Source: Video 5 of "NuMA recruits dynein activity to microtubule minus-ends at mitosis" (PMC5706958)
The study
The authors use laser ablation to cut kinetochore-fibers (k-fibers, microtubule bundles attached to chromosomes) in living mitotic mammalian cells, creating new microtubule minus-ends inside the spindle, and test how the motor dynein comes to act at such ends. Earlier work had shown that dynein pulls on minus-ends made this way.

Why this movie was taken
It shows a human RPE1 cell in which the microtubule-binding protein NuMA has been knocked out with an inducible Cas9 system. GFP-CAMSAP1 labels minus-ends (green); microtubules are red, presumably the siR-tubulin dye described in the methods (the caption does not give the colours). Single panel, one spinning-disk confocal slice over time. 'X' marks the ablation, '*' the plus-end of the cut k-fiber, the arrowhead its new minus-end. Clock in min:s, 00:00 being the first frame after ablation; the movie runs from -01:23 to 01:50. Frames were typically about 7 s apart before ablation and 3.5 s after. Scale bar 5 µm.

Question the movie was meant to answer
How does a newly cut k-fiber minus-end behave relative to the rest of the spindle in a cell lacking NuMA?

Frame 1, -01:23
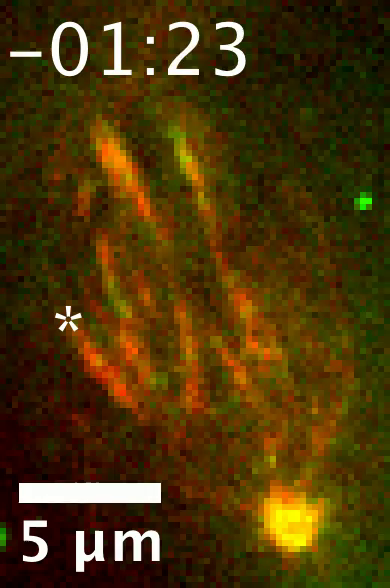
The spindle in this mitotic RPE1 cell is built from k-fibers, microtubule bundles with plus-ends held at kinetochores and minus-ends normally gathered toward a pole. In mammalian spindles, dynein carries minus-ends along neighbouring microtubules toward the pole, a pull that keeps poles focused and can reel in minus-ends created by a cut. NuMA binds both microtubules and dynein-dynactin, so it could link the motor to these ends. Severing a k-fiber in a NuMA-knockout cell tests whether a fresh minus-end is still pulled poleward, with GFP-CAMSAP1, which recognises exposed minus-ends, reporting where that end is.

No cut has been made yet. The target k-fiber, its plus-end marked by the asterisk, runs along the spindle's flank as an intact bundle about 4 µm long in this slice. Tubulin and CAMSAP1 coincide in one compact, intense focus, probably a centrosome with clustered minus-ends. Several k-fibers, including the target, fade out micrometres short of it, and weaker CAMSAP1 signal lies along some bundles. That would fit poor minus-end focusing without NuMA, but a single confocal slice also loses fibers that tilt out of plane, so this frame alone cannot show that they are detached. Chromosomes are unlabelled, so kinetochore attachment is inferred.

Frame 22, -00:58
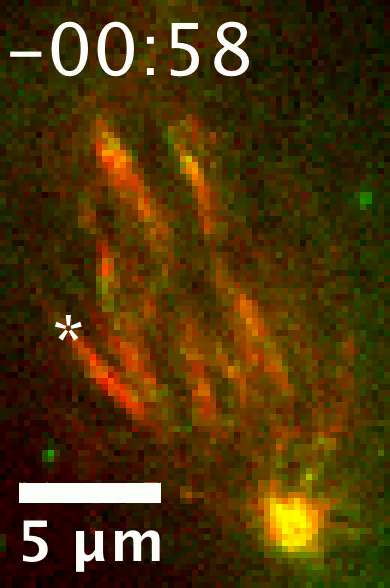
The uncut spindle holds its overall organisation over these 25 s, giving a baseline for the cut. The target k-fiber remains one continuous bundle. Its visible ends shift by only a few tenths of a micrometre, roughly poleward, while the centrosome-like focus stays nearly still. Small kinetochore movements or a slight tilt of the bundle could explain that, so it is not clear evidence of a pull.

The target's poleward end still fades out micrometres short of the focus, as do several inner bundles. This persistence makes a momentary focal wobble less likely, but a fiber steadily tilted out of the slice would look the same. Inside the spindle, a bent, branched-looking bundle now appears straighter, probably as neighbouring fibers slide, pivot or change depth.

CAMSAP1 marks no strong, stable cap on the target's poleward end, so a distinct spot after ablation would be informative about the new minus-end.

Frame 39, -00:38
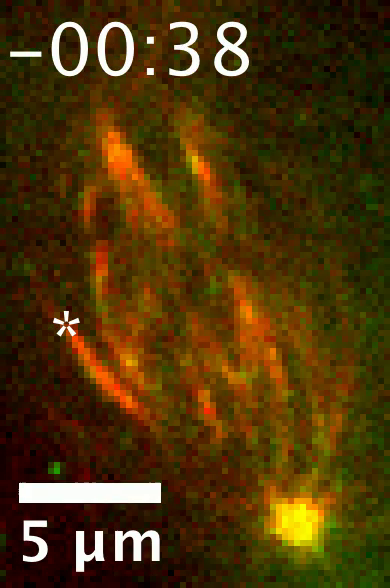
The spindle is still uncut and stays close to mechanical balance. The target k-fiber remains continuous, and its plus-end and the centrosome-like focus each move only about 0.2 µm. The slight poleward drift seen earlier does not continue, so it was probably ordinary jitter rather than the start of a pull.

The target now bows gently outward, and its faint inner end curves toward the spindle interior. A bent bundle implies forces or constraints at more than one place along it, perhaps links to neighbouring microtubules plus its kinetochore attachment, although a change in tilt could also expose more of an already curved fiber.

On the opposite side of the half-spindle, faint microtubule strands now join the long bundles to the focus. Some apparent gaps near the pole are therefore thin or out-of-plane connections, so a fiber that fades short of the focus is not necessarily detached. CAMSAP1 still forms no persistent spot at the target's poleward end.

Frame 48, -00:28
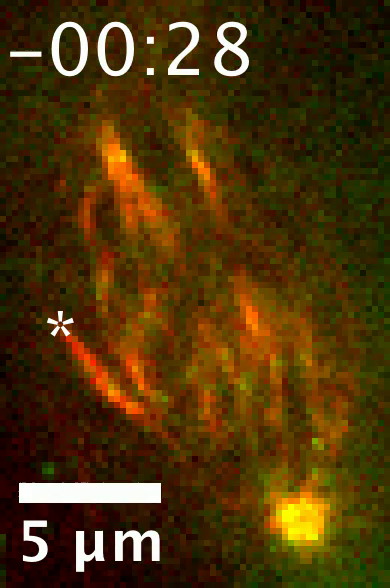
The spindle is still uncut. Its interior bundles rearrange over about 10 s while its overall frame holds: the target's plus-end shifts outward by about 0.2 µm and the centrosome-like focus moves even less. This small reversal of the earlier poleward drift fits kinetochore jitter, with no sustained pull on the target.

The target stays bowed, and a faint strand now continues about 1.5 µm past its bright segment, roughly toward the focus. The k-fiber therefore probably thins or tilts out of the slice rather than ending where it fades. Just inside it, a neighbouring bundle sharpens and converges on the target's poleward part, a possible site for crosslinks or for a motor to grip it, though proximity does not show a link.

Deeper bundles and the strands reaching the focus become fainter and more diffuse, through turnover or movement in depth, and the CAMSAP1 specks among them do not persist between frames. One CAMSAP1 patch does persist: it has marked the poleward part of a short bundle on the target's flank, nearer the chromosomes, since the recording began, and may be a cluster of exposed minus-ends.

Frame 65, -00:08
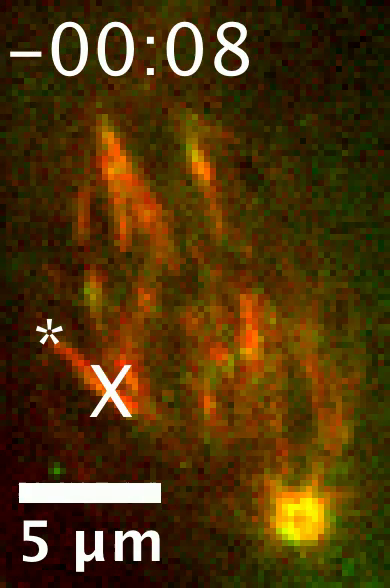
The spindle is about to be cut, or is just being cut: the X marks the ablation site on the target k-fiber, and the next clock zero is the first frame after the cut. The fiber shows signal on both sides of the X, but the marker hides the crucial stretch, so severing cannot be judged yet. A cut here would leave a stub of roughly 2.5 to 3 µm still attached to its kinetochore.

The target's plus-end has moved about 0.5 µm over 20 s, mainly sideways, away from the spindle interior. This is larger than the earlier jitter but is not poleward. The neighbouring inner bundle now meets the target around the X, probably by pivoting or being drawn together, so the new minus-end may form right beside microtubules a motor could walk on. The same closeness means the laser may also hit that neighbour.

The CAMSAP1 patch on the short flank bundle stays at its poleward part, as expected if that bundle's minus-ends lie exposed short of the pole.

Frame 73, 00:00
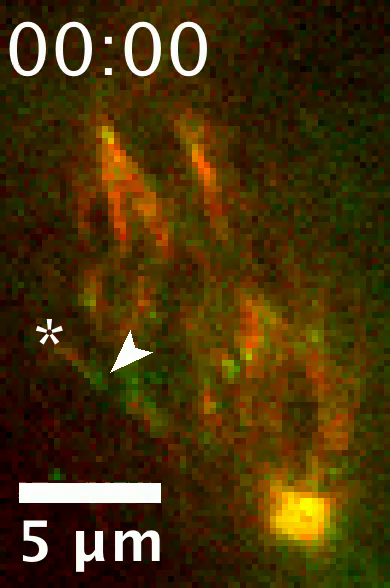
The target k-fiber appears to have been severed. A stub of roughly 2 to 2.5 µm remains from its plus-end to the new minus-end at the arrowhead, followed by a tubulin gap of about 1.5 µm before the next strand on the poleward side. Tubulin signal drops sharply along the stub and that strand, and in the neighbouring bundle that met them, while the rest of the spindle persists. The laser probably bleached dye around the cut and may have cut or damaged that neighbour too, so the dimming alone does not measure microtubule loss, and the poleward strand could be the target's remnant, the neighbour, or both.

Faint CAMSAP1 sits near the stub's inner tip, consistent with early binding to exposed minus-ends, but diffuse signal across the gap and on the poleward strand, where the cut creates plus-ends, makes this provisional. Part of it may simply be unmasked by the tubulin loss.

The stub keeps its place and angle, and the pole barely moves. The cut therefore causes no obvious immediate recoil, and whether the minus-end will be pulled poleward is still open.

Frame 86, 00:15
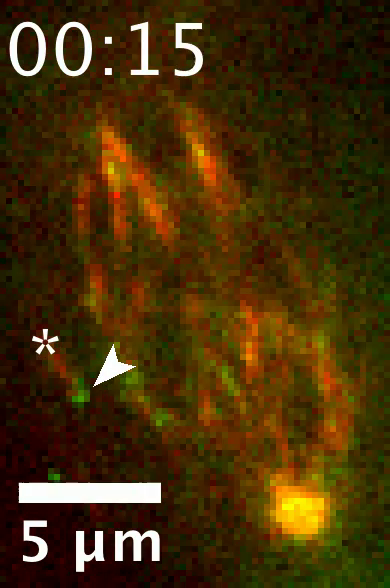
The severed k-fiber now exposes a clear minus-end, and that end is not being pulled poleward. CAMSAP1 condenses into a distinct spot at the stub's inner tip by 00:05 and stays there, turning the earlier provisional signal into good evidence for a true cut with free minus-ends.

The stub pivots about its plus-end by roughly 15-20°. Its minus-end moves just under 1 µm outward, away from the spindle body, while the plus-end shifts only about 0.4 µm and the pole barely moves. The tip therefore gets no closer to the pole, and its gap from the poleward strand widens. An outward movement like this does not itself need loss of NuMA: in HeLa and PtK1 cells, cutting an outer k-fiber releases compression in the bent bundle, which straightens and moves its kinetochores outward for about 11 s before they return (PMC4728446). Loss of an inner crosslink could add to it. In control cells dynein then carries such stubs poleward, but 15 s is too short to exclude a delayed pull.

The poleward strand persists with CAMSAP1 spots near both of its ends. New plus-ends usually depolymerise quickly after such a cut (PMC10348741), so its survival and its outer CAMSAP1 spot suggest that it belongs at least partly to the overlapping neighbour.

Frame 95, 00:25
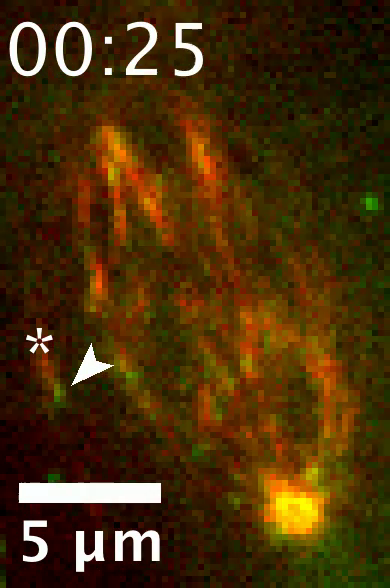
The severed k-fiber keeps swinging away from the spindle, so its minus-end still shows no poleward transport. The CAMSAP1-marked tip moves outward by about 0.35 µm in each 5 s step, while the plus-end and pole each shift only about 0.2 µm. The stub rotates roughly another 10-15°, and its tip ends up about 0.5 µm farther from the pole. Continued rotation about the kinetochore fits a fiber without an effective inward tether, probably pushed by residual torque or kinetochore movement. Without NuMA, dynein may not be recruited effectively to this end, but dynein is not imaged here and the swing may also have carried the tip beyond reach of neighbouring microtubules.

The tip's CAMSAP1 spot dims but persists, so the minus-end probably remains exposed; focus change or bleaching could explain the loss.

Tubulin reappears along the strand on the poleward side of the cut, which now extends farther toward the chromosomes. Its inner CAMSAP1 spot fades and the outer one lies along the strand, so neither firmly marks an end. A severed remnant should shrink from its new plus-end, so this is more likely the bleached neighbouring bundle regaining dye or coming into focus.

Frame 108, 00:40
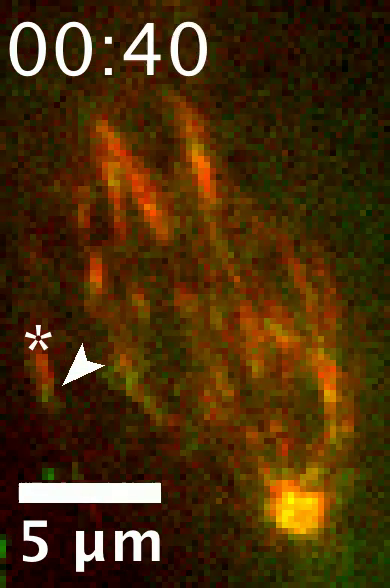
The severed k-fiber is settling into its new position, and nothing is reeling its minus-end back toward the pole. The CAMSAP1-marked tip still drifts outward, but by only about 0.35 µm over 15 s, with steps that shrink toward zero. The stub has rotated about another 10° around its plus-end, which stays within about 0.1 µm of its earlier place. A swing that slows like this fits a bundle relaxing after loss of its inner anchor, with kinetochore stiffness and viscous drag probably bringing it to rest. A motor walking the tip along a neighbouring track should instead carry it inward, and the tip is now slightly farther from the pole.

The stub remains about 2 µm long and keeps weak CAMSAP1 at its tip, so the exposed end shows no obvious net shortening. Its tubulin signal looks slightly stronger, perhaps from refocusing or dye recovery. The gap of more than 2 µm to the remnant strand may itself now limit any capture by dynein.

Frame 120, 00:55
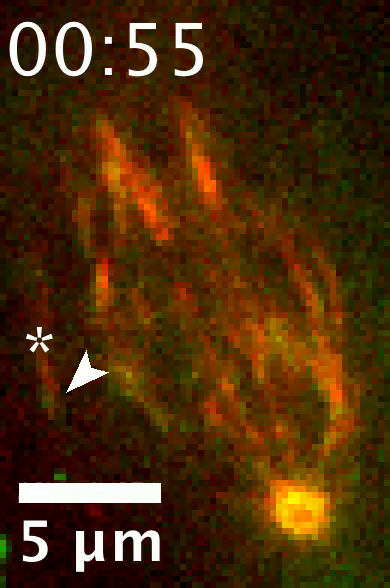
The severed k-fiber has essentially stopped swinging, and its minus-end is still not being transported poleward almost a minute after the cut. The stub keeps its angle to within a few degrees. Its tip shifts by roughly 0.3-0.4 µm, mostly along the stub's own axis, while the plus-end and pole each move only about 0.1 µm. This brings the tip marginally nearer the pole, but a change that small in a fading bundle is within positional uncertainty and falls well short of sustained reeling-in.

CAMSAP1 forms a compact spot at the tip again at 00:45, then dims along with the stub's tubulin by 00:55. The minus-end therefore remained exposed at least until then, and the joint fading probably reflects tilt out of the slice or bleaching more than selective CAMSAP1 release. The stub shows no clear shortening.

The remnant strand stays about 2.5 µm away, with no visible bundle bridging the gap. Weak dynein recruitment without NuMA fits this, but lack of a nearby track could now contribute too.

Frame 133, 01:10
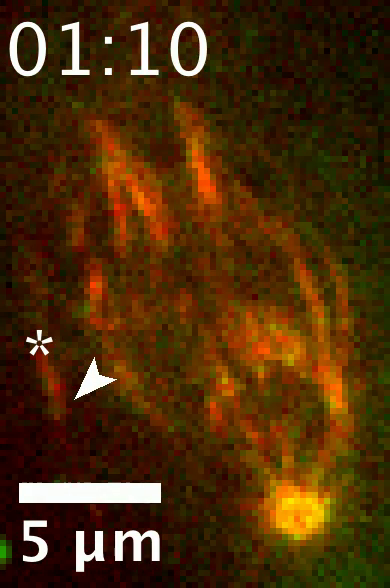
The severed k-fiber is still not reeled in, but its outward swing has partly reversed. The stub turns back toward the spindle by somewhat under 10° and its tip moves inward about 0.4 µm between 00:55 and 01:10, while the plus-end and pole shift only about 0.1 µm. The tip is thus about 0.4 µm nearer the pole, the first measurable inward movement. A pivot this small is probably kinetochore rotation or a wobble of a loosely held bundle; a weak or intermittent pull is possible, but sustained dynein transport should carry the tip steadily farther.

The distance from the plus-end to the tip rises by about 0.3 µm, so growth at the kinetochore may be pushing the minus-end along, although a change of tilt would look the same. The stub's tubulin is sharper, so the earlier fading was largely focus, not depolymerization. CAMSAP1 is no longer distinct at the tip, through bleaching, noise or release, so the end is now traced mainly by tubulin.

The strand on the poleward side of the cut is faintly continuous with the short uncut bundle on the same flank, so it is at least partly an intact neighbour. It remains about 2.5 µm from the tip, with no visible bridge.

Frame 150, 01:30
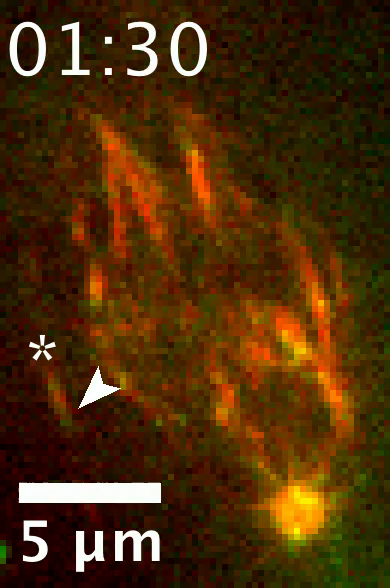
The severed k-fiber creeps inward without its minus-end being reeled to the pole. Over 20 s its minus-end moves about 0.4-0.5 µm and its plus-end about 0.2 µm, mostly along the stub's axis, while its angle changes by only a few degrees and the pole stays still, so the tip is about 0.4 µm nearer the pole. Part of this is movement of the whole stub with its kinetochore. The rest lengthens the plus-end-to-tip distance by about 0.2 µm, as growth at the kinetochore would; cut k-fibers regrow at roughly 0.4 µm/min even in dynein-inhibited, unfocused spindles (PMC10348741). A weak dynein pull, chromosome drift or a change of tilt remain possible. The tip stays more than 2 µm from the neighbouring strand, with no visible bridge.

Weak CAMSAP1 reappears at the stub's tip by 01:20, so its loss at 01:10 was probably focus or noise, and the minus-end is probably still exposed.

CAMSAP1 also still marks the poleward part of the short, uncut bundle on the same flank, and stays on a deeper bundle, both well short of the pole. These may include unfocused minus-ends, as expected without NuMA, though a faint strand continues beyond the flank bundle, so not all of its microtubules need end there.

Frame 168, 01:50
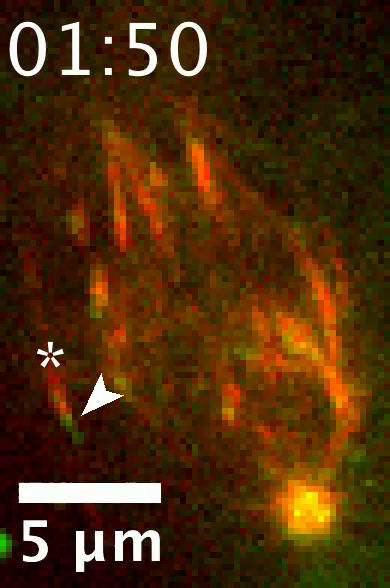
The severed k-fiber ends the recording still held out from the spindle, without its minus-end being reeled in for nearly two minutes after the cut. Its tip and plus-end each shift another 0.4 µm, and the centrosome-like focus moves about 0.3 µm, mostly in the same sideways direction, so the tip stays about 8.7 µm from the pole. This shared shift looks like spindle drift: the inward creep seen up to 01:30, when the pole was still, has stopped. The tip is now about as far from the pole as it was just after the cut.

CAMSAP1 is again distinct at the stub's inner tip, so the minus-end probably remains exposed, and the stub shows no shortening. The plus-end-to-tip distance is about 0.5 µm greater than in the first minute after the cut, which suggests slow growth at the kinetochore, but the tubulin-bright stretch itself stays near 2 µm, so a change of tilt or focus is not excluded. A faint neighbouring strand, with CAMSAP1 near its poleward end, still lies about 2-2.5 µm from the tip but does not reach it.

The persistent free end fits the idea that NuMA is needed to bring effective dynein to new minus-ends. This one cell cannot settle that, because dynein is not imaged, contact with a track may be lacking, and no NuMA-containing cell is shown here.

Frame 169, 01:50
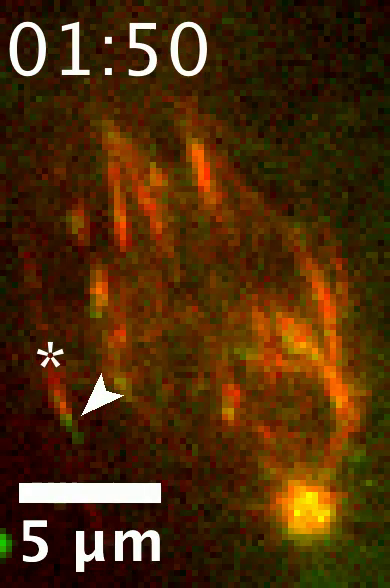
The spindle shows no new behaviour here: the clock still reads 01:50 and the cell is unchanged, so this is the last time point held on screen. It adds no further evidence that the severed k-fiber stays put.

Microtubules are not absent from the stub's flank, but none visibly reaches the new minus-end in this slice, so a missing contact remains an alternative to poor dynein recruitment without NuMA.

CAMSAP1 at the tip extends slightly past the clear tubulin signal, probably because only a few, dimly labelled microtubules reach the very end, although a small offset between the two channels would look the same.

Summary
Spindle poles form when dynein carries k-fiber minus-ends poleward along neighbouring microtubules. NuMA can link dynein-dynactin to those ends. In this NuMA-knockout cell, from -01:23 to -00:08 the target k-fiber was a continuous, gently bowed bundle with only small movements, fading micrometres short of the centrosome-like focus. The cut fell between -00:08 and 00:00 and left a kinetochore stub of about 2-2.5 µm. CAMSAP1 gathered at its inner tip by 00:05, reporting an exposed minus-end. Until about 00:40 the stub swung outward by roughly 40° around its plus-end, carrying the tip from about 8.7 to 9.7 µm from the pole, and then settled. Between about 01:00 and 01:30 the tip crept back by 0.7-0.9 µm, with the plus-end moving partly with it, and then stopped. By 01:50 it was about as far from the pole as just after the cut. CAMSAP1 at the tip was intermittent but distinct at the end. The stub did not shorten; its plus-end-to-tip distance rose by about 0.5 µm after 01:00, possibly through slow growth at the kinetochore.

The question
In this cell, the new minus-end stays separate from the rest of the spindle and makes no net progress toward the pole in 110 s. It first swings outward (00:05-00:40), then drifts back (01:00-01:30), and ends about 8.7 µm from the pole with no visible bridge to neighbouring microtubules (00:25, 01:10, 01:50). In the paper's companion movie of a NuMA-containing PtK2 cell, a CAMSAP1-marked tip instead travels about 3 µm and rejoins the spindle within some 45 s, although the species differs. The movie answers the behavioural question clearly for one cell in one optical slice, though a weak or brief pull during the late creep cannot be excluded. It answers the mechanism only partly: dynein is not imaged and the tip may lack a track. A companion movie of another NuMA-knockout cell supports failed recruitment, since dynactin makes no visible spot at the new minus-end and that stub is not transported either.

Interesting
1. The cut fiber swings outward and slows. In NuMA-containing cells too, cutting a bent outer k-fiber releases compression and moves kinetochores outward for about 11 s before they return (PMC4728446), so the swing itself need not reflect loss of NuMA; its persistence to about 00:40 may. I am confident of the swing, not of its cause. Repeat cuts in control and knockout RPE1 cells with kinetochores labelled, with and without the crosslinker PRC1, in volumes.

2. CAMSAP1 marks the poleward part of a short uncut bundle on the same flank, far from the pole, from before the cut to the end. These may be unfocused minus-ends. Confidence is moderate, because bundles can leave the slice and a faint strand continues beyond this one (01:10). Fast three-dimensional imaging and NuMA rescue would test it.

3. A curved bundle on the opposite flank, faint before the cut, becomes a long arc running to the pole (01:10, 01:50); tubulin signal there rises by about half between 00:00 and 01:50 while the bundles nearest the chromosomes stay nearly constant. The spindle may have rolled, bringing it into focus, or microtubules may have built up there. Confidence is low for either. Roll would also alter the stub's apparent angle and length, so volume imaging with uncut and off-target-ablated controls would help.

